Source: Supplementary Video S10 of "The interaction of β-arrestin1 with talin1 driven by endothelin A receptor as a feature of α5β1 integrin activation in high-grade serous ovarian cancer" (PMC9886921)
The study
The authors use human ovarian cancer cells, patient-derived and established lines, to study how endothelin-1 (ET-1), acting through its endothelin A receptor, relates to integrin α5β1 and to tumour cell behaviour on mesothelium.

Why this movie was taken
It belongs to the mesothelial clearance assay. A single tumour spheroid is placed on a monolayer of primary human mesothelial cells grown on fibronectin. Here the Rho kinase (ROCK) inhibitor Y27632 (10 µM) is combined with ET-1 (100 nM in the general methods); a companion movie shows Y27632 alone. Single panel: transmitted light in grey with a magenta fluorescence overlay. Only the mesothelial cells are described as dye-labelled (PKH26 or CellTracker Deep Red); which dye the magenta shows, and which cancer cells form the spheroid (OV.GEM#20, OVCA433 or SKOV3), is not certain. The methods give 24 h of imaging at 30 min intervals. No clock or scale bar is visible.

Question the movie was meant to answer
What happens to the mesothelial layer around and under the spheroid when ET-1 is given with ROCK inhibited?

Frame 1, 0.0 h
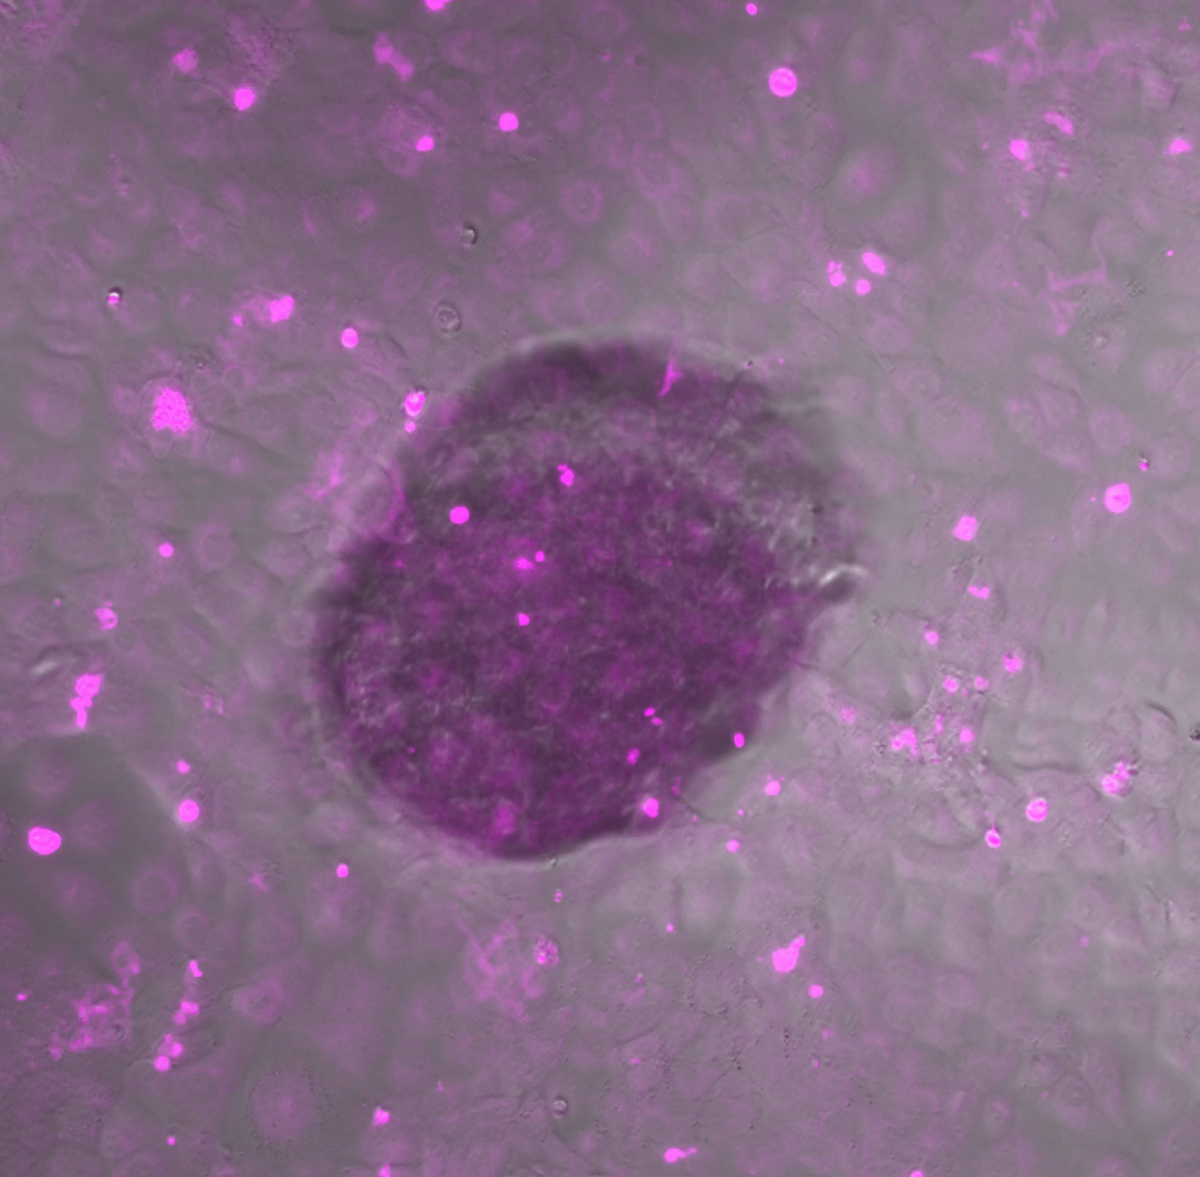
The system is a model of how ovarian cancer seeds the peritoneum: a compact tumour spheroid resting on a sheet of primary human mesothelial cells, which normally form a continuous barrier over matrix, here fibronectin. From other work, spheroids breach such sheets by gripping fibronectin through α5β1 integrin and pulling on it with actomyosin, so that mesothelial cells detach and move aside. ET-1, through its endothelin A receptor, can feed into Rho signalling. ROCK would then raise myosin contractility, and Y27632 blocks that step, so the experiment asks whether ET-1 can still drive clearance without it. The drug bathes both cell types, so mesothelial tension and adhesion may change too.

At the start the barrier looks essentially intact. Weakly labelled, closely packed mesothelial cells surround the spheroid, and the label continues across most of its footprint, where a few rounded cell outlines show through. This fits mesothelium still lying beneath, although dye in the tumour cells cannot be excluded. The spheroid remains dense and cohesive, with one small projection on its flank and no obvious spreading skirt of cells. The scattered intense bodies are probably rounded or dying mesothelial cells, or dye-rich debris, already present before any clearance.

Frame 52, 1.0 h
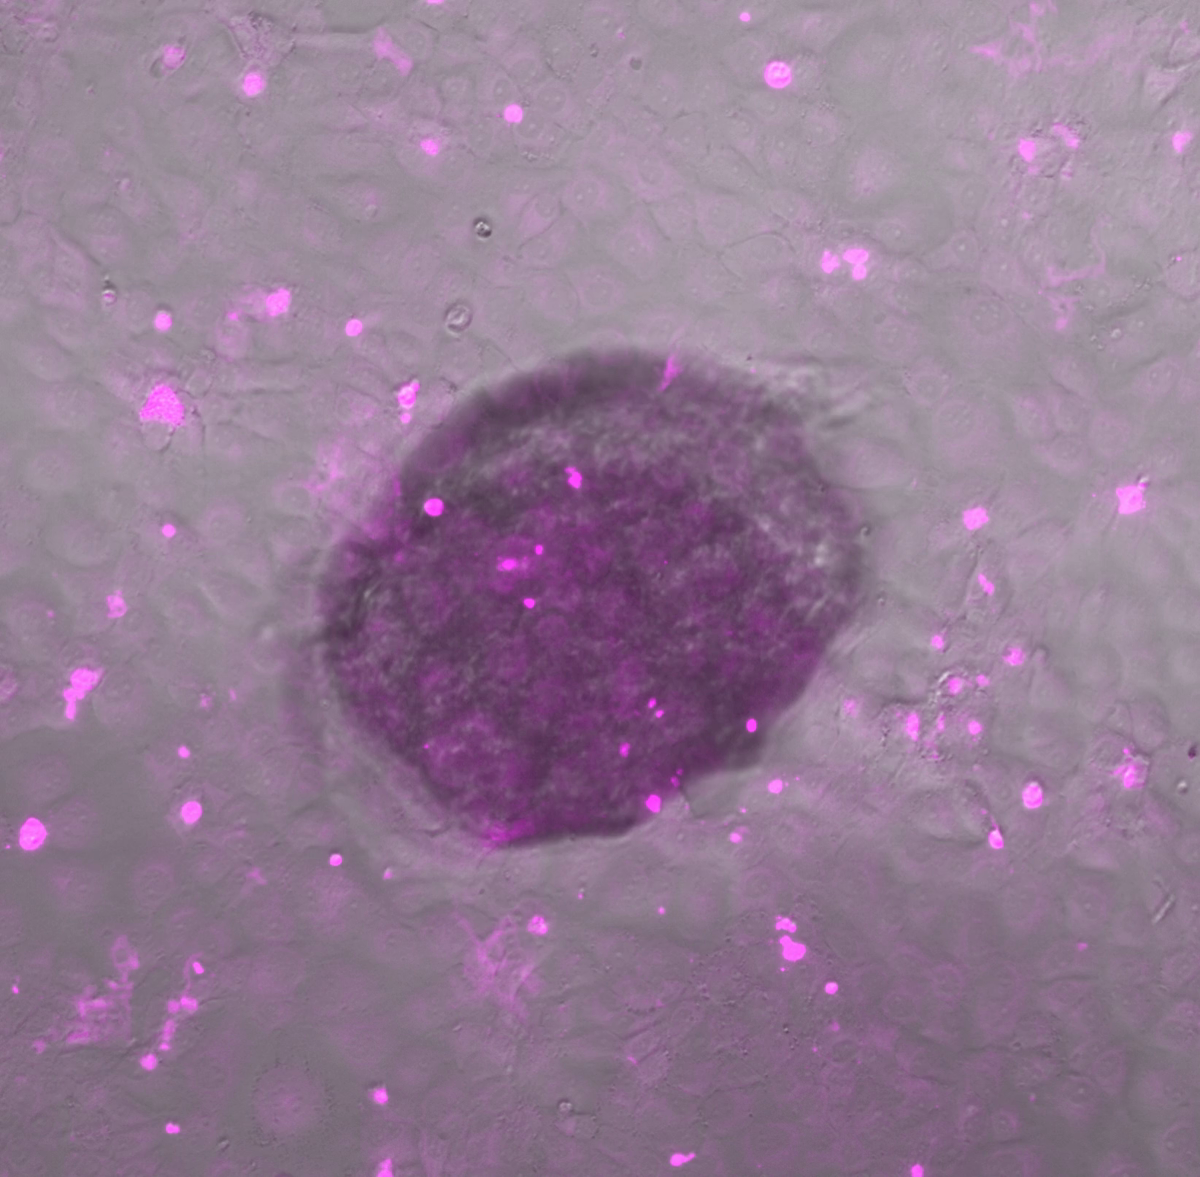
The spheroid is settling and rearranging as one cohesive body, but it has not begun to clear the barrier. Its flank projection is no longer visible and that side is now rounder, while the opposite lower margin has drawn in slightly. Intense bodies over the spheroid have shifted relative to one another, so cells or debris there are moving rather than simply drifting with the whole aggregate. Cell-cell adhesion probably still outweighs spreading on the substrate; with ROCK blocked, tumour cells may attach without pulling hard, though one hour is too early to credit the drug.

Label persists across the footprint, and neighbouring mesothelial cells remain packed up to the spheroid, their borders partly clearer because focus changed. A faint rim along the lower flank could be early spreading or out-of-focus spheroid edge. Intense bodies in the sheet mostly stay put, arguing against broad displacement of the mesothelium.

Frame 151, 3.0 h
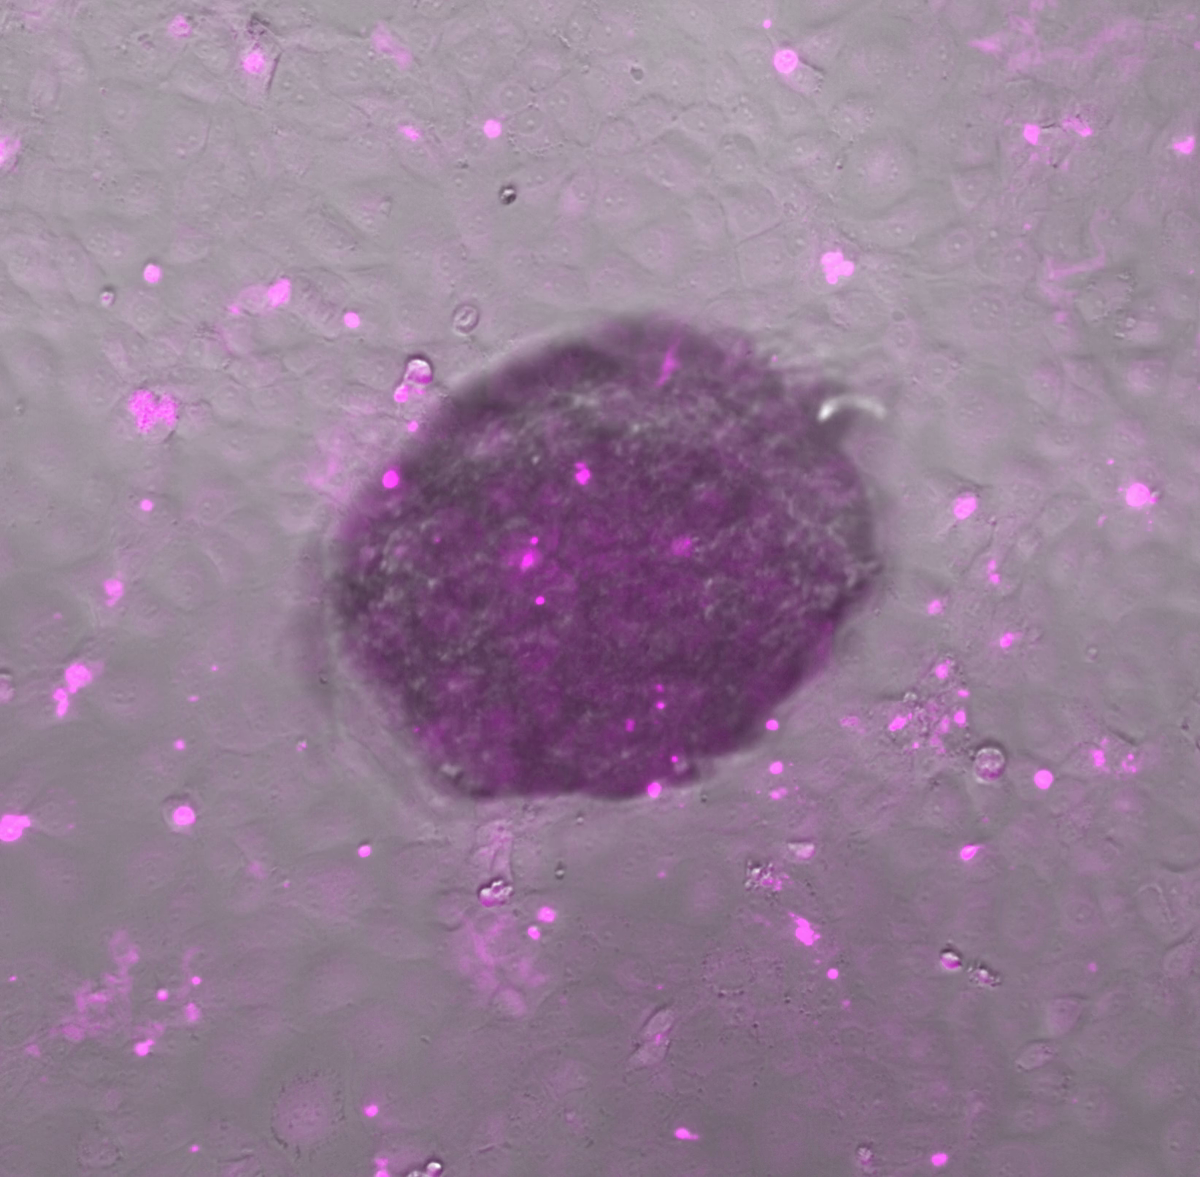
The spheroid is still repositioning on the mesothelium as one body, mostly in the last hour, without opening a visible gap. Its lower margin has drawn in while the opposite, previously paler side has become denser, which suggests rolling or redistribution of tumour cells, with focus contributing. Most intense bodies within the footprint kept their pattern as the margins moved, so many probably lie in the mesothelium beneath, not on the spheroid as the 1.0 h note implied. Labelled material remains on the ground uncovered below, supporting a surviving sheet there.

This looks like a weakly anchored aggregate rather than one pulling mesothelial cells aside, as expected if ROCK-dependent traction is low, but the movie alone cannot show this. Several refractile, rounded or granular cells have appeared, including one pair beside the upper flank that looked fragmented before becoming rounder. They are probably dying or detaching mesothelial cells; because they are scattered well beyond the spheroid, they suggest general stress or turnover more than local clearance.

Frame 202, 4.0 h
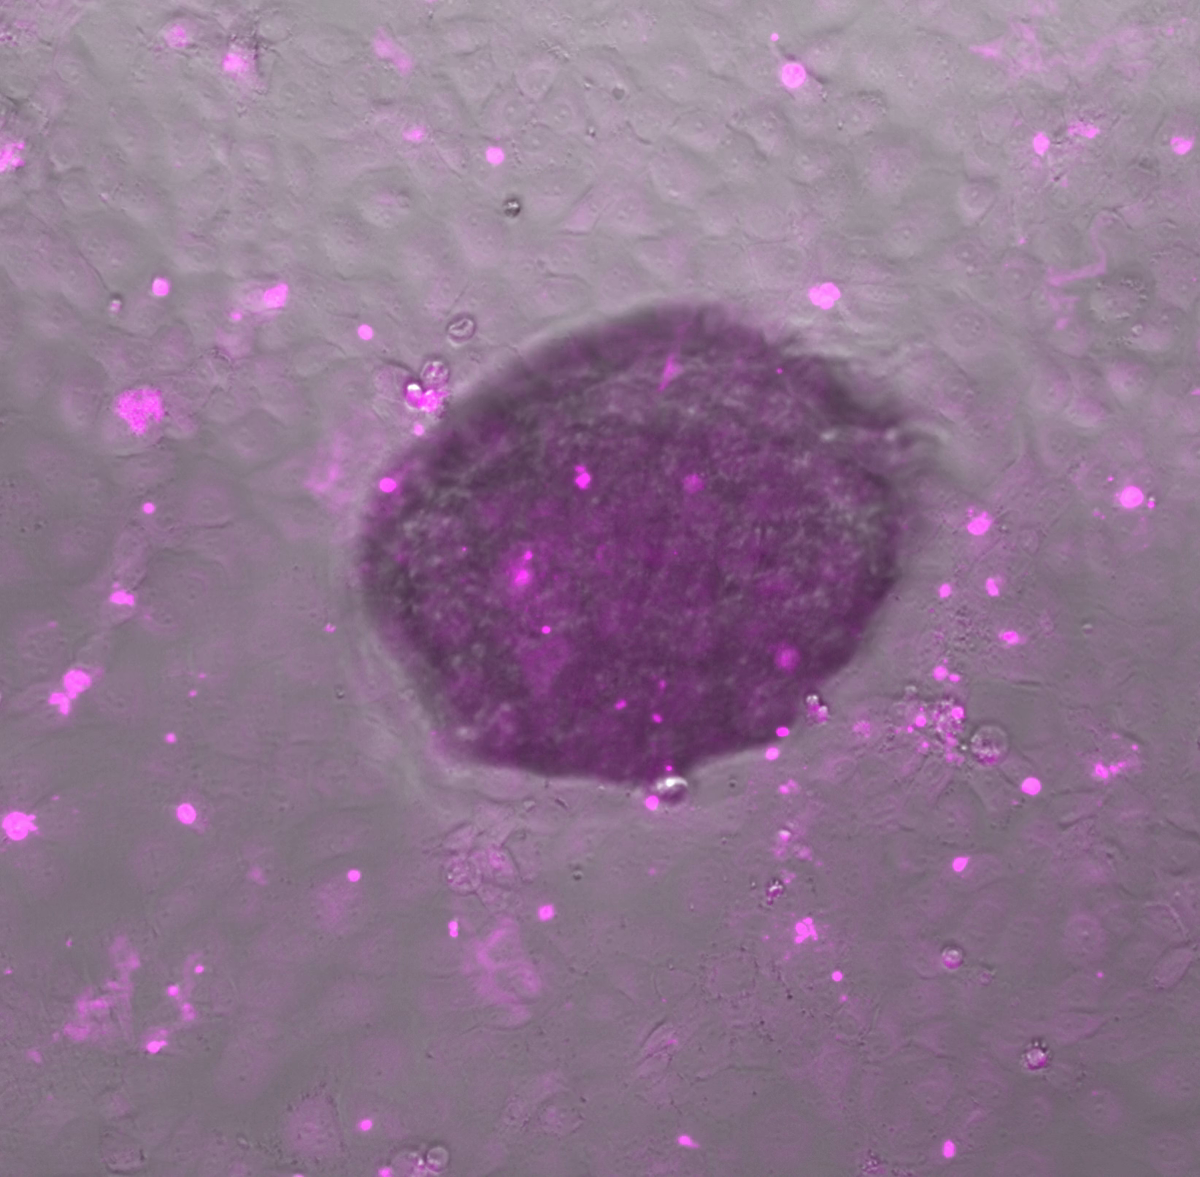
The spheroid keeps sliding or rolling as one body, and the barrier stays closed around it. Its trailing flank and lower margin have drawn in while the opposite flank advanced, a displacement of roughly a tenth of its width within the hour. Several intense bodies in the footprint barely moved as the margins shifted, which strengthens the case for mesothelium still lying underneath. Ground exposed along the lower flank still carries labelled, textured cells.

Mesothelial bodies above the spheroid shifted slightly toward it, the opposite of outward clearance. The sheet is probably remodelling its own shape and tension, possibly loosened by Y27632, though stage drift may contribute.

The bright-edged notch on the advancing flank has given way to a blurred, tapering edge with fine streaks, either early spreading or the contour of a turning aggregate. A refractile rounded cell now sits at the lower margin, but others lie far away, so local killing or displacement by the tumour is unproven.

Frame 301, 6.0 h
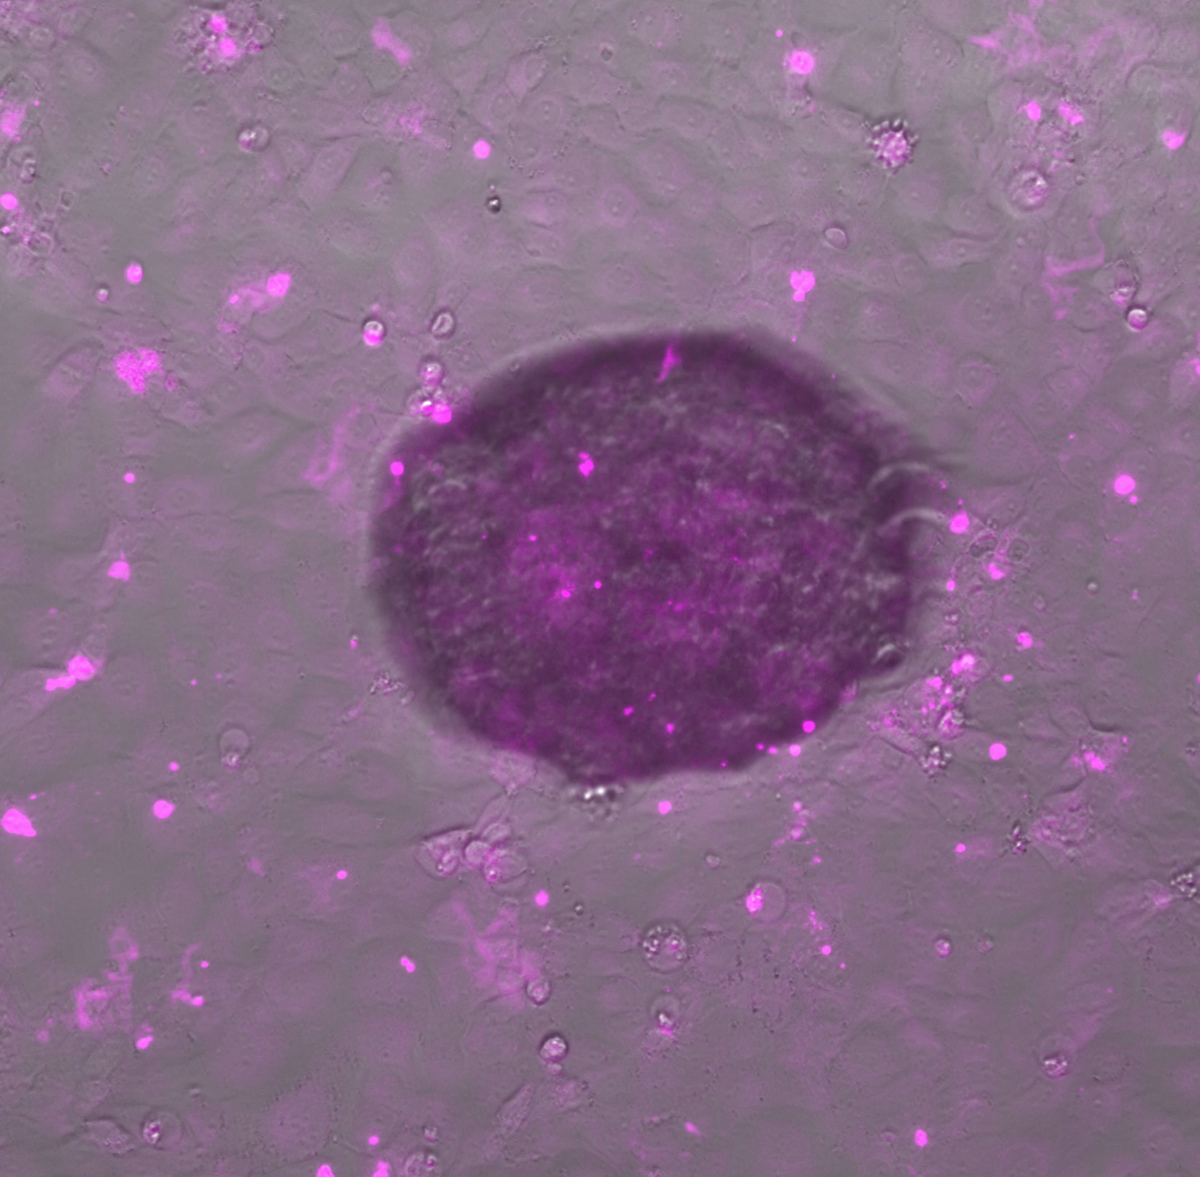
The barrier still holds as the spheroid repositions without spreading or compacting: its upper margin draws in while its advancing flank edges outward, and its footprint changes by only 1 to 2 percent. Intense bodies inside the footprint kept their places relative to the surrounding sheet while that margin came down, again favouring mesothelium underneath. Labelled bodies outside the advancing flank show no coordinated outward movement, and some lie closer to the spheroid, so its advance is not pushing the sheet aside.

The streaked edge on that flank has resolved into rounded, bright-edged bulges. This favours loosely attached or protruding cells over the flat spreading considered at 4.0 h, though focus also changed.

The clearest change is in the mesothelium, where more rounded, vacuole-like or granular cells have appeared, including a knobbly one far above the spheroid. They are probably dying or detaching cells, scattered rather than ringing the tumour. In other cells ROCK often drives apoptotic blebbing, so the knobbly surface may mean incomplete inhibition or a ROCK-independent process; this movie cannot tell which.

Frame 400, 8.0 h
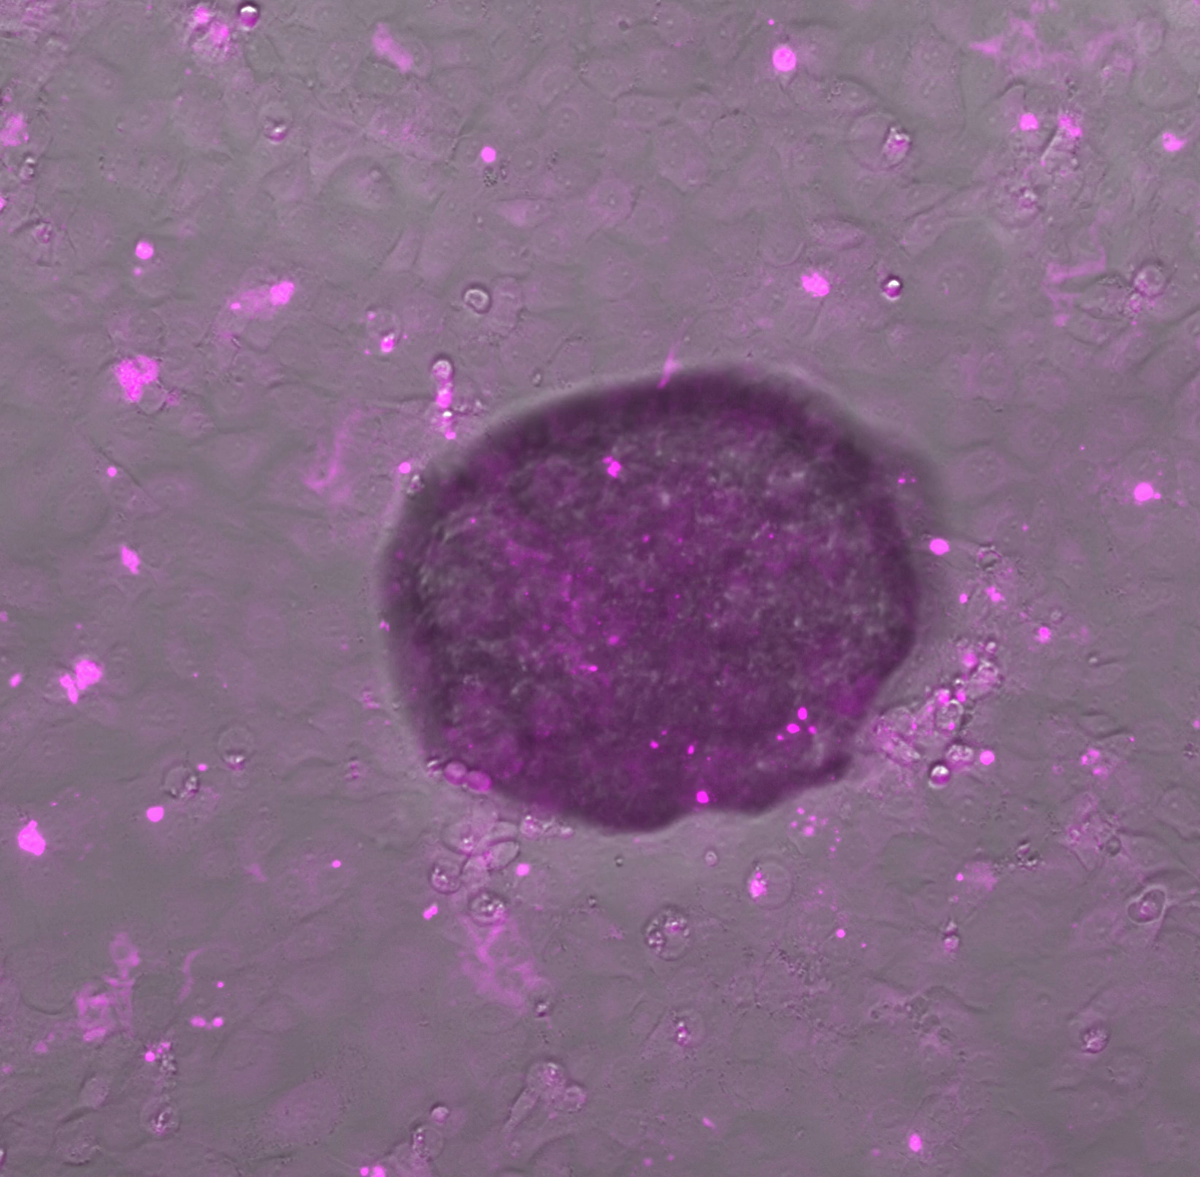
The spheroid is still travelling over the mesothelium rather than boring through it. It shifts as one compact body toward its lower side, mostly in the last step, with no matching displacement of the sheet. A labelled streak inside its upper margin stays put and now extends beyond the retreating edge, while an intense body below it has been covered yet remains visible. Both strongly support labelled mesothelium lying underneath. The newly exposed ground shows no hole, so the contact was probably weak or reversible, consistent with low traction under ROCK inhibition but not proof of it.

The bulges on the side flank have smoothed out, so they did not lead to dispersal or spreading.

Mesothelial turnover continues. The distant knobbly cell has collapsed into a small refractile remnant, probably a dying cell, perhaps being taken up by a neighbour. More rounded, labelled cells now cluster along the lower flanks; this could be local stress or early detachment, but others still appear far away.

